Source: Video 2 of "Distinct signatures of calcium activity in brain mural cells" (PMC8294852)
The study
The authors use two-photon microscopy in living mice and in acute brain slices to record calcium in the mural cells (smooth muscle cells and pericytes) that cover blood vessels of the somatosensory cortex, at rest and under various stimuli.

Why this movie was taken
It is part of the basic description of each mural cell type, here ensheathing pericytes, which sit on 1st to 4th branch order vessels. It was filmed in vivo through a cranial window, without stimulation; the text cites it for lightly anaesthetised mice (1.2% isoflurane). Pdgfrb-CreERT2 mice express the calcium sensor GCaMP6s in Pdgfrb-positive cells (brighter when calcium rises), and sparsely in some astrocytes. Blood plasma is filled with intravenous 70 kDa Texas Red dextran. Panels, left to right: merge (GCaMP6s green, Texas Red red), TxRed alone, GCaMP6s alone. Recorded at 11.84 Hz; the printed clock runs from 00:00 to 01:28, read as min:s. Frames in the file are partly duplicated. Scale bar 10 µm.

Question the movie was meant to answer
Does calcium in ensheathing pericytes change over time without stimulation and, if so, where and in what pattern?

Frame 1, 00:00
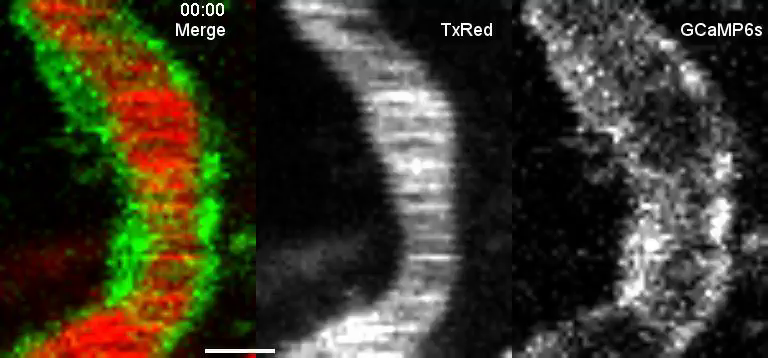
Ensheathing pericytes wrap this small cortical vessel almost continuously, their GCaMP6s lining both walls and extending faintly over the lumen between them. Inside, flowing plasma carries the Texas Red dextran, while red blood cells exclude it; their passage during the line-by-line scan probably produces the dark and light stripes across the lumen, so the vessel is perfused.

In other work, these cells on the first branches off penetrating arterioles contain smooth muscle actin and contract their vessels rapidly (PMC12491807). Calcium entering through voltage-gated channels or released from internal stores can activate myosin through calmodulin and myosin light-chain kinase, narrowing the lumen. With no stimulus given, the recording asks whether calcium fluctuates spontaneously, and whether the whole sheath rises together or small parts act independently.

At this moment, the sheath is unevenly bright: the strongest patches lie on the outer wall below the widest part of the bend and in a thicker part on the inner side near the lower curve, while the bend's own outer wall is dim. These could be local calcium elevations, but thicker cytoplasm or more sensor would look the same, and single-frame noise adds speckle. The lumen is about 12 µm wide at the dim bend and about 8 µm along the brighter lower stretch. That pairing would fit more tone where calcium is higher, but one frame cannot separate it from fixed vessel shape.

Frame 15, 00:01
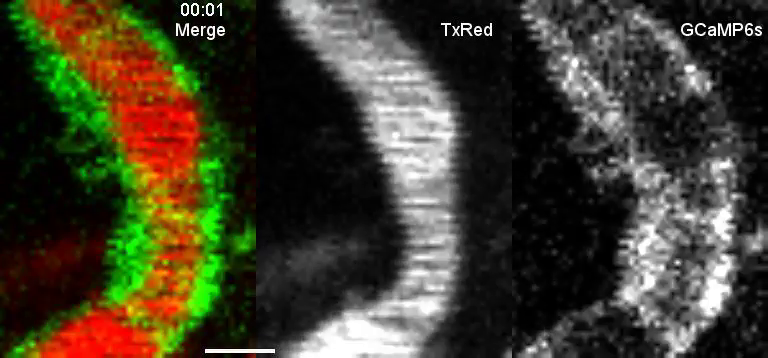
The lower part of the ensheathing pericyte covering may be starting a small local calcium rise. Its GCaMP6s stays level for the first second, then strengthens on both walls and across the lumen between them, and the bright outer-wall patch now extends further down the vessel. The sheath just above does not follow: the outer wall at the widest part of the bend stays dim, so any rise is confined to one segment rather than shared along the vessel.

The evidence is still weak. The rise is only about 15%, and a dip of similar size on the inner wall came and went within the same second, so noise or slight movement through the focal plane could contribute. Axial movement could also brighten one segment while dimming its neighbour.

The dextran-filled lumen keeps its width and its changing stripes, so flow continues without visible constriction. Contraction would in any case probably lag a calcium rise this recent.

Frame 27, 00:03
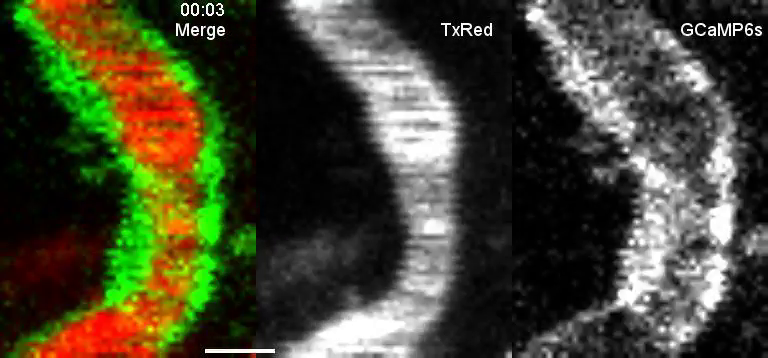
Calcium is probably rising in more of the ensheathing pericyte covering, no longer only in its lower part. The outer wall at the widest part of the bend, dim a moment ago, fills in from below within about half a second until its GCaMP6s forms a nearly continuous line. The inner wall beside and above the bend also brightens. The contrast between an active lower segment and an unresponsive neighbour therefore no longer holds; the bend's outer wall was simply later.

The rise is uneven, and the strongest spot on the outer wall now sits higher than the earlier patch. Calcium could be spreading within a cell or recruiting neighbours from below, or several domains could be reaching high calcium at slightly different times; the upper inner wall brightens at about the same time as the bend, so one simple wave moving upward does not explain everything. One sheath cell cannot be told from several here.

Contraction may be beginning where calcium rose first: the lower lumen has gone from about 7.5 to just under 7 µm, while the bend is still near 12 µm. The change is close to the limit of what edge blur allows.

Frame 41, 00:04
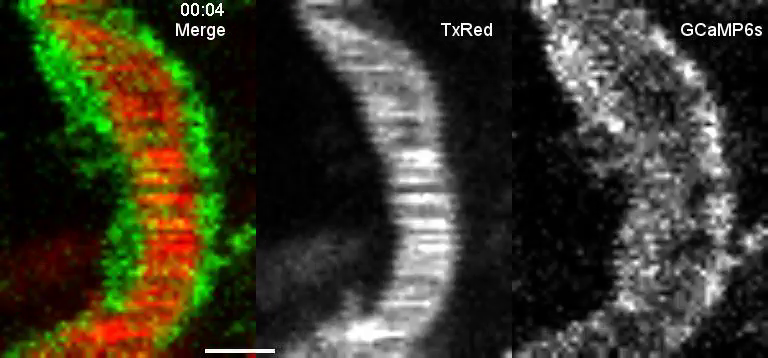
The ensheathing pericyte covering completes a calcium transient: GCaMP6s peaks along both walls of the lower segment and the outer bend, then falls over about a second. The lower inner wall loses its bright band first, while the bend's outer wall and the upper inner wall stay comparatively bright, so the sheath does not reset uniformly. Pumps returning calcium to stores or out of the cell probably drive the decline, at a pace GCaMP6s can follow.

The lumen beside the lower sheath narrows to roughly 6 µm around the peak, then widens to about 8 µm as the signal fades. The bend follows about half a second later, shrinking from about 12.5 to just over 9 µm, and is only starting to reopen. Calcium rising before each stretch narrows fits calcium-driven contraction followed by relaxation.

At the bend the outer and inner edges of the dextran column both move inward, the outer one further, which fits narrowing and not a sideways shift. A change in focus could still contribute, but a neighbouring labelled process does not change with the sheath, arguing against a field-wide change of signal.

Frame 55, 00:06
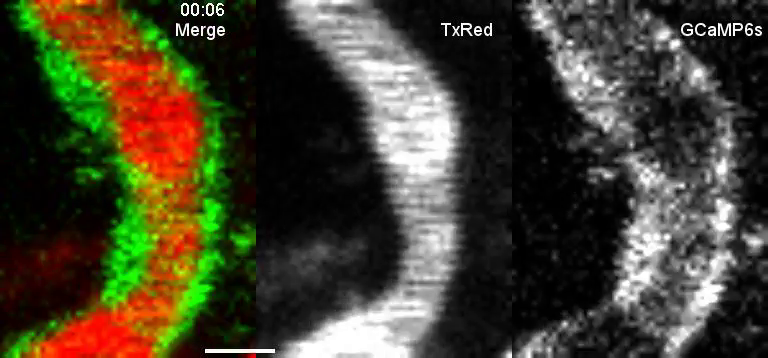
The lower part of the ensheathing pericyte covering fires a second, smaller calcium transient almost as soon as the first has faded. GCaMP6s rises first in two patches on the outer wall, within a fraction of a second, then on the inner wall opposite. By now the outer wall has begun to dim, while the inner wall remains bright. The upper inner wall brightens slightly as well, but the bend's outer wall keeps dimming. The sheath therefore does not act as one unit, and the two walls are slightly out of step. The border near the narrowing below the bend could mark the edge of a cell or of a calcium domain within one; no cell outline settles which.

The lumen inside the active segment narrows from roughly 8 to 7 µm, which supports local calcium-driven contraction. The bend meanwhile widens to about 12 µm beside its quiet sheath, but much of that is its delayed relaxation from the previous contraction rather than a separate response. Plasma still fills the narrowed stretch.

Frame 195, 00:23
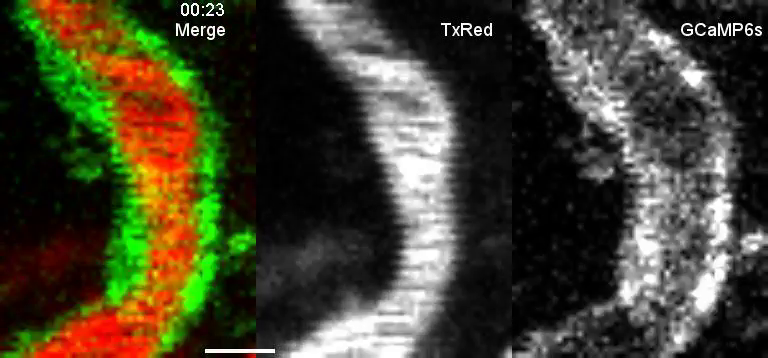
The ensheathing pericytes are cycling: since 00:06 calcium has risen across nearly the whole sheath three times, peaking near 00:09, 00:16 and 00:21, and the vessel has narrowed with each rise. At each peak GCaMP6s spreads along both walls and over the lumen, and the bend shrinks from about 12 to 8–9 µm about half a second after its calcium rises, then reopens just after the calcium falls. Other work finds arterioles begin to narrow about 0.3 s after a direct trigger to their smooth muscle (PMC9481242), so contraction and relaxation at this pace are plausible.

Both edges of the lumen move inward, and the labelled processes beside the vessel do not brighten, so tissue movement is not the simplest explanation. The dextran also dims at each peak, including in the vessel below, so a small focus shift may add to the effect, as may the sheath folding over a thinner lumen.

Between rises the widest part of the bend returns to dim, while the lower outer wall stays bright and a compact spot on the upper outer wall stands out. By 00:23 the lumen is again about 12 µm wide at the bend, so no lasting change in tone is evident.

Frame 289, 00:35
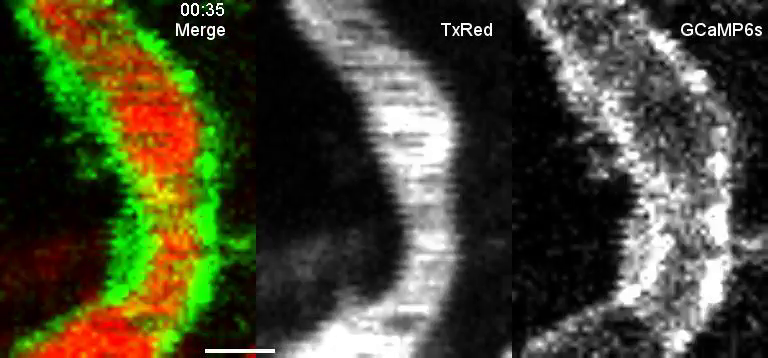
The ensheathing pericytes go through another full cycle and are now in the rising phase of the next. Calcium is low around 00:26, then GCaMP6s climbs along both walls from 00:27 and peaks near 00:29 over nearly the whole sheath; the bend narrows from about 13 to 8 µm half a second later and has largely reopened by 00:31. A smaller rise at 00:31, clearest in the lower and upper sheath, interrupts the decline, and the bend's outer wall is dim again by 00:34.

At 00:35 the signal is climbing once more, along the upper inner wall and in separate patches on the outer wall of the bend. The bend is still nearly 12 µm wide while the lower lumen has already narrowed to about 7 µm. Calcium high with the bend still open is what the start of a calcium-driven contraction should look like, and a focus shift would explain it poorly because the lumen at the bend stays dark.

The compact upper outer-wall spot outlasts these changes, though it brightens with each rise. Thicker cytoplasm or more sensor probably explains why it stands out. Lumen width shows no lasting change in tone.

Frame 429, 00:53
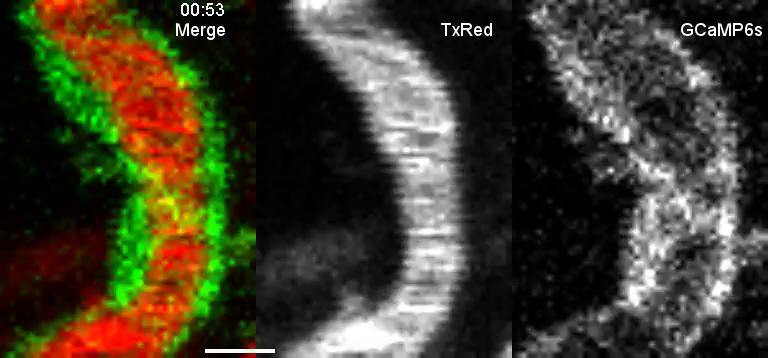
The ensheathing pericytes complete three more cycles by 00:53, two strong and one weak. The rise under way at 00:35 peaks near 00:36–00:37 and the next near 00:44; each brightens both walls over nearly the whole visible sheath, and the bend closes to about 8 µm within a second, then reopens to 13 µm. From about 00:48 to 00:50 GCaMP6s stays low, especially along the outer wall of the bend. Both walls then brighten at 00:51, but the outer wall of the bend reaches only about half its usual rise, and the bend narrows only to about 11.5 µm at 00:52.

That weak cycle is informative: less calcium goes with less narrowing, and the sheath brightens while the dextran column is still wide. Both fit calcium setting the strength of contraction, although a focus shift could scale the two together. The spacing, seven to eight seconds between narrowings, now looks like slow vasomotion.

The two lower outer-wall patches, on either side of the small side process, keep their positions even in the dim phase, so patchiness there probably reflects, in part, fixed cell shape or sensor content. By 00:53 the bend is back to about 12 µm, so there is no lasting change in tone.

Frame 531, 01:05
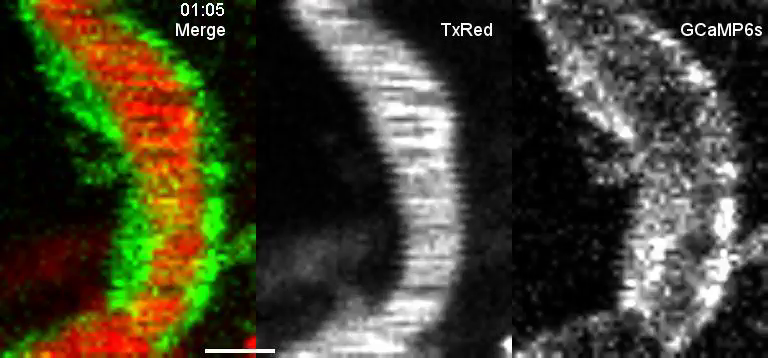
The ensheathing pericytes go through two more calcium rises, near 00:58 and 01:04, each starting in the lower segment and involving the bend a fraction of a second later. From 01:00 to 01:02 GCaMP6s is low along the upper sheath and bend, but the lower outer wall stays bright. The lower inner wall brightens at 01:03, nearly the whole sheath by 01:04, and much of the rise has faded at 01:05.

The lumen follows the same order. In the later cycle the lower stretch narrows to about 6 µm at 01:04, then the bend shrinks from about 13 to 9 µm and is still reopening at 01:05, after the lower stretch has already widened. Each stretch narrows about half a second after its own calcium rises, and relaxes in the same order. Staggered narrowing fits contraction of successive segments better than a focus shift, which should affect all of them at once. The rise at 00:58 narrowed the bend to a similar 9 µm.

A brief dark gap across the narrowed column at 00:58 is probably blood cells excluding plasma, rather than closure. The bend recovers after each cycle, so tone shows no lasting change.

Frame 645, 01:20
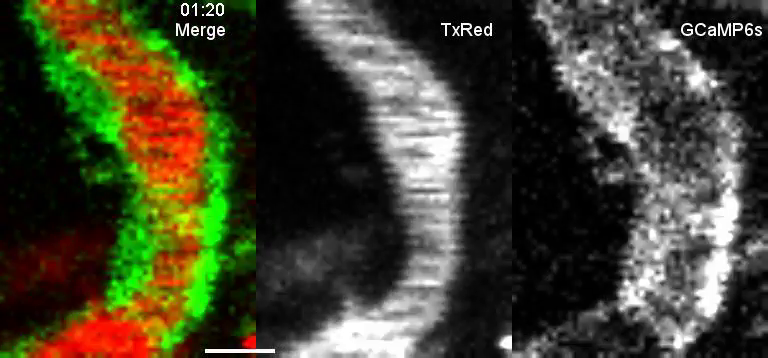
The ensheathing pericytes produce the longest contraction so far, then another that spreads visibly. The first follows the last cycle after only four to five seconds: calcium peaks near 01:08 and again at about 01:10, and the bend stays at about 8 µm between the two crests before reopening. A second rise arriving before relaxation would hold the vessel narrow in this way.

At 01:13–01:14 GCaMP6s is low around the bend but still bright on the lower outer wall. From 01:15 the bright stretch extends up that wall, reaching the bend by 01:16–01:17 as the upper inner wall brightens, and nearly the whole sheath is bright by 01:17–01:18. Progress from the lower segment to the bend over one to two seconds fits calcium spreading within a cell or recruitment of neighbours. The upper sheath rises at about the same time as the bend, so this is not one front moving steadily along the vessel.

Narrowing follows: the lower lumen shrinks first, and the bend, about 13 µm wide as calcium starts to rise, reaches about 8 µm at 01:18. The dextran dims along the vessel at that point, so a small focus shift may exaggerate it. By 01:20 the bend has reopened to about 12 µm, while the lower outer wall remains bright.

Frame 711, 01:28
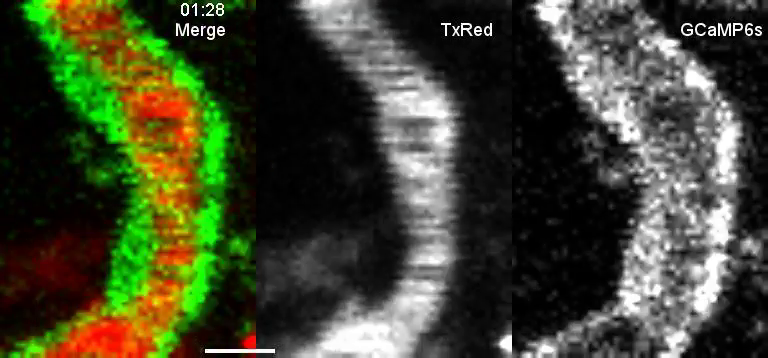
The ensheathing pericytes pass through the deepest calcium low of the recording and then begin another widespread rise. After a small rebound around 01:20–01:21, GCaMP6s fades over most of the sheath until 01:25, with the bend's outer wall almost dark and the bend open to about 13.5 µm, its widest. The outer wall starts to recover at 01:26, and by 01:28 both walls are bright, with a gap between the bend and lower outer-wall bands that may mark a cell or domain border.

By 01:28 the bend has narrowed to about 11 µm and the lower stretch to just under 7 µm, again pairing high calcium with a smaller lumen; the rise is unfinished. The labelled process beside the inner wall does not brighten, which argues against a field-wide signal gain. Dimmer, thinner dextran along the vessel still allows some focus shift.

This is the thirteenth rise seen, after twelve spaced about five to nine seconds apart, so slow vasomotion is now well supported. The present interval, more than ten seconds, is the longest, so the rhythm is not strict. The lower outer wall and the compact upper spot also dim at 01:22–01:25, so their brightness is not wholly fixed.

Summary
Ensheathing pericytes cover this vessel almost continuously. In other work, rising calcium activates their myosin and narrows the lumen, and calcium removal lets it reopen. Here calcium rose and fell without a stimulus in repeated cycles: peaks near 00:03, 00:09, 00:16, 00:21, 00:29, 00:36, 00:44, 00:52 (weak), 00:58, 01:04, 01:08–01:10 and 01:17, with a thirteenth starting at 01:27. The spacing was 5–9 s (about 0.15 Hz) until the last gap of more than 10 s.

The lumen narrowed with every rise, the bend typically from about 13 to 8–9 µm and the lower stretch from about 8 to 6 µm, and reopened each time. Calcium led narrowing by about half a second and reopening followed its fall. Both edges of the bend moved inward, the outer one about twice as far, while two labelled processes nearby did not brighten. This fits calcium-driven contraction much better than movement. The dextran dimmed at the peaks, so focus shifts may contribute, and a thickening sheath over a thinner lumen may inflate the GCaMP6s rise. Plasma flow continued.

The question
Largely answered for this vessel. Calcium in ensheathing pericytes changes repeatedly without stimulation, as slow, irregularly spaced oscillations that involve nearly the whole visible sheath and accompany vasomotion. The clearest swing is on the bend's outer wall, from almost dark to bright in nearly every cycle. The lower segment usually rises first, with the bend a few tenths of a second later (more than a second at 01:15–01:17). Smaller, more local rises also occur, as at 00:06. The lower outer wall looks persistently bright partly because it sits near the top of the display range, which hides its true swing; it and the compact upper outer-wall spot still dim at 01:22–01:25. Individual cells and true amplitudes remain unclear, because no calcium-independent cell label corrects for wall movement and the display clips the brightest signal.

The study's companion movies point the same way: in the smooth muscle movie calcium also leads narrowing, by about 0.7 s, whereas in the capillary pericyte movie calcium and vessel width show no clear relation.

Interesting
1. The rhythm matches vasomotion in other work: about 0.15 Hz in cortical arterioles (PMC10942987), with ensheathing pericyte calcium peaking at 0.05–0.1 Hz (PMC12491807). Confidence that calcium and width oscillate together is high; that these cells generate the rhythm, rather than following the upstream arteriole or pressure, is not shown. Recording both sites and blood pressure together would separate these. In other work nimodipine reduced these cells' calcium transients and removed their slow rhythm (PMC12491807), so it should weaken this one.

2. The size and duration of contraction follow calcium: the weak rise at 00:52 narrowed the bend only to about 11.5 µm, and the double rise at 01:08–01:10 held it near 8 µm longest. Confidence is moderate, since a focus shift could scale both. Volume imaging with a static pericyte label would test it.

3. The lower stretch narrows and reopens before the bend, so the two briefly change width in opposite directions, as at 00:04–00:06. A delay in calcium between segments explains this without one segment stretching another. The upper sheath rises with or slightly before the bend, so a single travelling wave is unlikely. Whether a gap between the outer-wall bands is a cell junction that delays the signal is a guess; sparse membrane labelling and gap-junction block would test it.

